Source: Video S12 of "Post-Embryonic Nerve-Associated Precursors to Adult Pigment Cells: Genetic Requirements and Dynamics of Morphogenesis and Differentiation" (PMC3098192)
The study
The authors ask where the precursors of adult melanophores (black pigment cells) reside in zebrafish larvae during the larval-to-adult transformation, and which genes they need. They use molecular markers, dye labelling, mutants and time-lapse imaging.

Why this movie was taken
It is part of the time-lapse description of cell behaviour deep in the body. It is an enhanced, enlarged detail of Video S11, showing a nerve plexus near the base of the caudal fin, in the medial region of a larva. This individual is a kita mutant carrying Tg(mitfa::GFP), which labels cells of the melanophore lineage, including precursors that may also form iridophores. Single greyscale panel; bright signal is taken to be GFP. A red arrowhead marks one cell to follow. The general method was explanted larval trunks on an inverted epifluorescence microscope, one image every 20 or 30 min for 18-24 h; the exact interval and duration here are not stated. No clock or scale bar.

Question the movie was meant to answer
What do mitfa::GFP+ cells located along peripheral nerves do over time, and does their position relative to the nerves change?

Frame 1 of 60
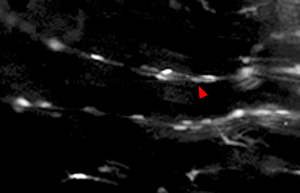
Pigment-lineage precursors are strung along peripheral nerves deep in the larval trunk, where the nerves gather into a plexus at the base of the caudal fin. These cells derive from the neural crest, and mitfa encodes the transcription factor that specifies melanophores, so mitfa::GFP reports lineage competence rather than finished pigment cells; some may become iridophores. In other vertebrates, nerve-associated crest cells, including Schwann cell precursors, can yield melanocytes, the nerve serving as both a niche and a track. This larva lacks functional kita, the Kit receptor that supports melanoblast migration and survival, so any movement seen here can occur without it.

The nerves themselves are unlabelled; I infer them from two long files of GFP+ cells. Most of these cells are slender spindles aligned end to end or in small overlapping groups, as expected of cells flattened against axons. The arrowhead marks one such group on one nerve, with at least two closely apposed bodies. A few GFP+ cells already lie off these files: a bipolar cell with long processes, and a bent, thin cell beside the other nerve. They may have left a nerve, or may sit on finer branches. The test is whether the marked cell stays put, slides along the nerve, divides or departs.

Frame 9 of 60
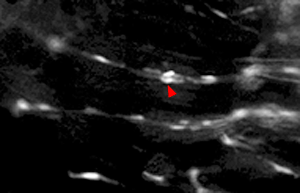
The marked precursor appears to slide along its nerve without leaving it. It starts as the dimmer body beside a bright cell and barely shifts at first. Late in the interval its place empties quickly and the arrowhead jumps to the neighbouring pair, whose lower body is now brighter, while the bright cell it left stays put. Bodies overlap there and one already occupied that lower position, so identity across the jump rests partly on the authors' tracking. Such a pause-and-run would suit a cell using the nerve surface as a track.

Most other cells in the two files hold position, consistent with stable adhesion to nerve or glia. Off the files, cells are livelier: the bipolar cell shifts along its long axis, a nearby cell travels several body lengths, and a rounded cell near the plexus elongates and moves away from the nerve. Since kita is mutant, this motility does not require functional Kita; which signals drive it cannot be read here.

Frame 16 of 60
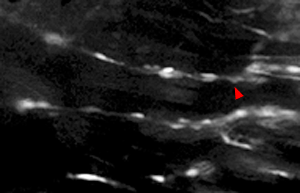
The marked precursor turns round and runs back along its nerve toward the plexus, passing a resident without displacing it. Its body leaves the lower side of the bright pair, draws out into a thin strand reaching the bright cell it began beside, gathers beneath that cell, then emerges on the far side as a faint, slender body in the gap before the bright cluster. One cell has now moved both ways on one nerve, so the nerve serves as a track without imposing a direction. The ordered sequence strengthens the case for gliding, although while the bodies overlap a process extended by the resident is hard to exclude. Stretching, then gathering, suggests the leading end adheres before the rear is pulled in, probably using axons, glia or their matrix as substrate.

The neighbours it passes hold position, so motility differs between cells sharing one nerve, and explant drift cannot explain the run. Off the nerves, a forked cell retracts its long process and becomes compact, and the cell that had travelled toward it stops and shortens into a bright body. The bent cell beside the other nerve straightens its outer arm but keeps its near end close to that nerve.

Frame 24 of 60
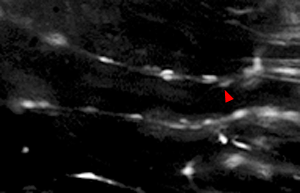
The marked precursor stops advancing and reverses again. It lingers in the gap before the bright cluster, then shortens, rounds up and backs toward the resident cell it had passed, ending as a small oblique body bulging from one side of the nerve. A faint, thin process already points from the bulge into the space between the nerves. The cell has probably loosened its leading adhesion, and the bulge may be the start of leaving, though it still touches the file.

Beside the other nerve, the bent cell resolves into two compact bodies with a clear gap. Division is possible, but I see no prior rounding, so it may always have been two cells end to end. Off the nerves, the cell that had travelled and then shortened abruptly rounds and breaks into bright pieces within a frame, and small bodies then appear farther away, suggesting death with debris drifting or being carried off. The formerly forked cell nearby stays compact and intact. Kita loss could lower survival, but one cell cannot show that. At the plexus, a GFP+ cell or process now projects across the nerve axis.

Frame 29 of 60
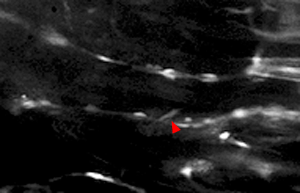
The marked precursor leaves its nerve and crosses to the neighbouring one. It first sends a thin process into the space between the nerves while its body still touches the file; one frame later the body has detached, and the process points ahead toward the second nerve. The process then shortens, the body compacts and rounds near that nerve, and finally it stretches into an oblique spindle whose leading end meets the file in a gap between resident cells. The vacated site stays empty, so the whole cell moved. The bulge and reversal noted earlier were therefore a prelude to departure.

This order suggests that the protrusion anchors before contraction frees the rear, probably on matrix or a fine unlabelled branch. Depth is unresolved, so true contact with the second nerve is unproven. Functional Kita is not required for this exit. Residents on both nerves mostly hold position. Beside the second nerve, one of the two compact bodies rounds, then reorients without dividing, and the gap between them narrows.

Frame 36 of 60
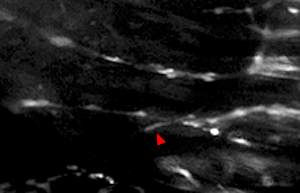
The marked precursor does not settle on the second nerve. It slips lengthwise through the gap between residents, shortens as it clears the file, and emerges on the far side within about two frames. It then draws back slightly while a thin strand bridges its rear to a resident on the file. After that it only creeps outward, and the strand varies in length but still reaches the file at the end. The strand may be a trailing attachment or a process feeling back toward the nerve. Contact with a nerve, if made, was therefore not enough to hold this cell; it may instead have passed at another depth. Residents of the first nerve stay put, but one on the second nerve slides about half a body length toward the fork and closes up on its neighbour.

Beside the second nerve, the rounded cell throws out a long curved process away from the nerve for about a frame, withdraws it, and moves toward the file and away from its partner. The earlier narrowing of their gap has thus reversed, and the process was probably a brief probe.

The long bipolar cell off the nerves stays intact until it abruptly breaks into bright, scattered beads along its length, probably dying. This is the second such loss off the nerves, compatible with poor survival without Kita, but explant stress or light damage could also cause it.

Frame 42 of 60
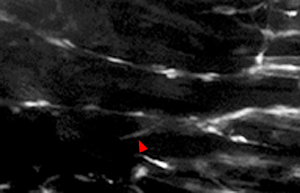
The marked precursor keeps moving away from the second nerve, slowly and in a stretch-and-gather cycle. The rear strand that reached the file is drawn in within about two frames as the body shortens, which favours a trailing attachment over a process feeling back. The cell then extends a thin process ahead, on the side away from the file, and the body follows until it is a long, faint spindle. A dim strand again points back toward the nerve, so a fine tether may remain. Its dimness probably reflects thinning or a change in depth rather than loss of mitfa expression.

The rounded cell beside the second nerve flattens into a spindle and within two frames slides up against the file at the fork, trailing a tail toward its partner. It was therefore rounded only temporarily, neither dividing nor dying, and nerve contact can be gained as well as lost. The two lower residents there lose their separate outlines as it arrives, so overlap hides which bodies lie on the nerve. By the end it has slipped back a little along the tail. Farther from the nerves, the formerly forked cell, now a bright spindle, advances about one body length behind a thin leading process, somewhat faster than the marked cell. Residents of the first nerve mostly hold position, so motility is still selective, not general drift.

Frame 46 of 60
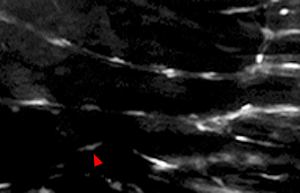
The marked precursor breaks free of its trail and speeds up, heading obliquely away from both nerves and mostly toward the head, away from the fin. It moves little while the faint strand still points back to the second nerve; then the strand disappears, the body shortens, and the cell covers about two-thirds of a body length per frame, at least twice its earlier pace. A fine process ending in a small bead precedes the body, and short processes extend from both ends by the close. Release of a rear adhesion was probably limiting its speed, which supports the tether reading, though a strand leaving focus would look similar. It now travels without a visible nerve file, perhaps on matrix or an unlabelled branch.

At the fork of the second nerve, the formerly rounded cell first pauses, compact, just below the junction, then elongates and slides back up against the file, while its partner stretches out along the lower branch. This repeats its earlier approach, so its contact with the file comes and goes. Off the nerves, the nearby bright spindle lengthens largely in place, and the round body beside it loses its outline, by spreading beneath it or breaking up. Residents elsewhere stay put.

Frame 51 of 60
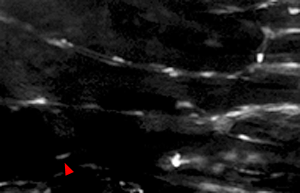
A second precursor now leaves a nerve, so departure is not peculiar to the marked cell. At the fork of the second nerve, a spindle shortens into a thick rod, extends a thin process outward, bends away and enters the space between the nerves. It rounds for one frame, then re-elongates, with a faint strand reaching back toward the fork. Probing, gathering and detaching follow much the order of the marked cell's exit; the strand may be a tether or a new process. This is most likely the formerly rounded cell: the bright body moves to its exit in small, continuous steps while the other cell of that pair stays on the lower branch, although overlap with residents at the fork leaves some doubt. Its association with the file was then brief.

The marked cell travels on toward the head and a little farther from both nerves for about three frames, then stalls as a short rod without obvious processes. Stalling may reflect weaker traction or a pause before repolarizing.

Off the nerves, the bright spindle withdraws its leading process, compacts and becomes lobed. Compaction preceded one earlier loss, but this cell remains intact and may be changing direction. Most residents stay put.

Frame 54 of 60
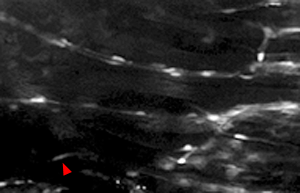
The second precursor returns to its nerve, so its departure was a brief excursion. From its rounded pause beside the fork it stretches into a spindle along the strand that led back, and its body slides down that line over three frames until it merges with the file, leaving a thin outward process. That strand now looks like a retained or renewed attachment that guided re-entry. The marked cell shed its trail and kept going, so tether release may separate leaving from probing, though two cells cannot establish that.

The marked cell ends its stall by lengthening at both ends while its body barely advances, probably regaining traction before another move.

Off the nerves, the compacted bright cell opens into two bright bodies, each with processes. This fits division after rounding, but the round body seen earlier may have lain beneath it, making this separation of two cells. Intact processes argue against death for now.

On the first nerve, a slender cell shifts toward the plexus while its neighbours stay put.

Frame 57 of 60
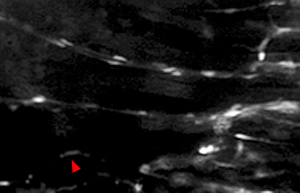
The marked precursor reverses again, now in open tissue. It creeps toward the head for two frames, barely gaining distance from the nerves and trailing a faint strand, then jumps back about a body length along that strand's line. The jump is mainly toward the fin, roughly parallel to the second nerve, and only slightly toward it. It ends arched, with short processes at both ends. Pulling back along a retained trailing attachment, as the second precursor did, would fit, so shedding one tether did not commit this cell to one direction.

The second precursor does not stay where it rejoined the nerve: its bright body passes through the fork and probably enters the branch toward the plexus as its outward process disappears. Overlap with resident cells makes the handoff uncertain.

Off the nerves, the two bright bodies rejoin as a bent chain, become forked, then gather into a lobed mass with small pieces alongside. This weakens my division reading and suggests one deforming cell or two touching cells; early fragmentation is possible. Residents along the first nerve stay put.

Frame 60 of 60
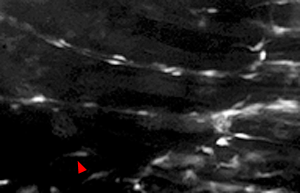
The marked precursor ends unattached to either visible nerve file, shuttling rather than returning. It glides toward the plexus for two frames, roughly parallel to the second nerve and with a process ahead, then retreats more than half that distance, with fine processes at both ends. The earlier reversal was therefore probably part of a back-and-forth search, not a pull back to the nerve. Competing protrusions could produce this without a lasting leading edge.

Another cell begins to peel from the second nerve. Beyond the fork, a body on the branch toward the plexus tilts outward, sends a thin process into the space between the nerves and ends oblique, with its base still at the file. The order resembles the start of the earlier exits, but departure is not complete.

Nearer the lower branch, the lobed bright mass compacts and moves up, then separates into two bodies with a clear gap. This revives division, but two touching cells parting fits equally well; their intact shapes weaken the case for early fragmentation. A rounded cell farther off the nerves stretches into a spindle, and near the plexus a cell bridging two branches loses its span and gathers beside a bright neighbour.

Most residents on both nerves hold position to the end. In this kita mutant, a minority of mitfa::GFP+ cells can thus slide along, leave or rejoin nerves; their eventual fate is not shown.

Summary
Neural crest-derived precursors use peripheral nerves as a home that most keep and a few leave. Spindle-shaped mitfa::GFP+ cells line two presumed nerves. Most residents shift by half a body length or less from frame 1 to 60 and a few creep up to about one toward the fin, so explant drift does not explain the movement of others. The marked cell runs along the first nerve toward the head (frames 1-9), then back past a resident toward the plexus (9-16), then reverses again and bulges from the file (about 24). It crosses to the second nerve (24-29), slips past or through it (29-36), and moves off by stretching, gathering and releasing a rear strand (36-46). It then stalls, reverses and shuttles in open tissue, still unattached to a visible file at 60. A second cell reaches the second nerve's fork by 38, leaves it by 51, rejoins it by 54 and probably moves on toward the plexus; another starts to peel off by 60. Protrusion, anchorage and rear release probably drive these moves. Functional Kita is not required for them, and the authors state in the legend of Video S11 that wild-type larvae behave similarly. The frame interval is not stated; 20 min would give about 20 h, within the general method, but this is an inference, and there is no scale bar.

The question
The movie answers this partly: position relative to the nerves does change, but only for a minority of cells. The marked cell moves both ways along one nerve (frames 1-24), leaves it (24-29), passes the second (29-36) and ends away from both (46-60). The second cell, probably the one that rounded beside the second nerve, joins the file (36-46), leaves (46-51) and returns (51-54), so association can be gained as well as lost. Most residents stay. The limits are that nerves are inferred from files of GFP+ cells, depth is unresolved, identity is uncertain where bodies overlap, and fate is not shown. One kita mutant explant cannot give normal frequencies. In the study as a whole, some nerve-associated precursors reach the skin and differentiate there [PMC3098193], a step not seen here.

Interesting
1. Rear attachment may decide whether a cell leaves. The marked cell at least doubled its pace once its trailing strand vanished (42-46), whereas the second cell went back along its strand (51-54). Detachment is also a regulated step elsewhere: in mice without EdnrB, melanoblasts fail to leave nerves for the inner ear [PMC8316242]. Confidence is low to moderate: two cells, and strands can leave focus. Test: membrane and axon labels, confocal imaging, and laser cutting of strands.

2. Cells sharing a nerve differ in motility. Residents may be glia-like or quiescent precursors and movers more committed melanoblasts. The difference is clear; its cause is a guess. Test: photoconvert single cells, follow their fate, and compare glial and pigment markers, with and without ErbB inhibition.

3. Off-nerve cells may survive poorly. Two broke into pieces, one after travelling and shortening (16-24) and one long bipolar cell (29-36), while no resident on the files visibly did. The authors' Video S15 shows mitfa::GFP+ cells fragmenting and vanishing in another kita mutant, and embryonic melanocytes need kita to survive [PMC1781495]. Nerves could supply survival signals, or Kita loss could expose free cells. Confidence is low, since explant stress or light damage also fits. Test: a live death reporter in kita mutants and wild types, at lower light and after nerve ablation.

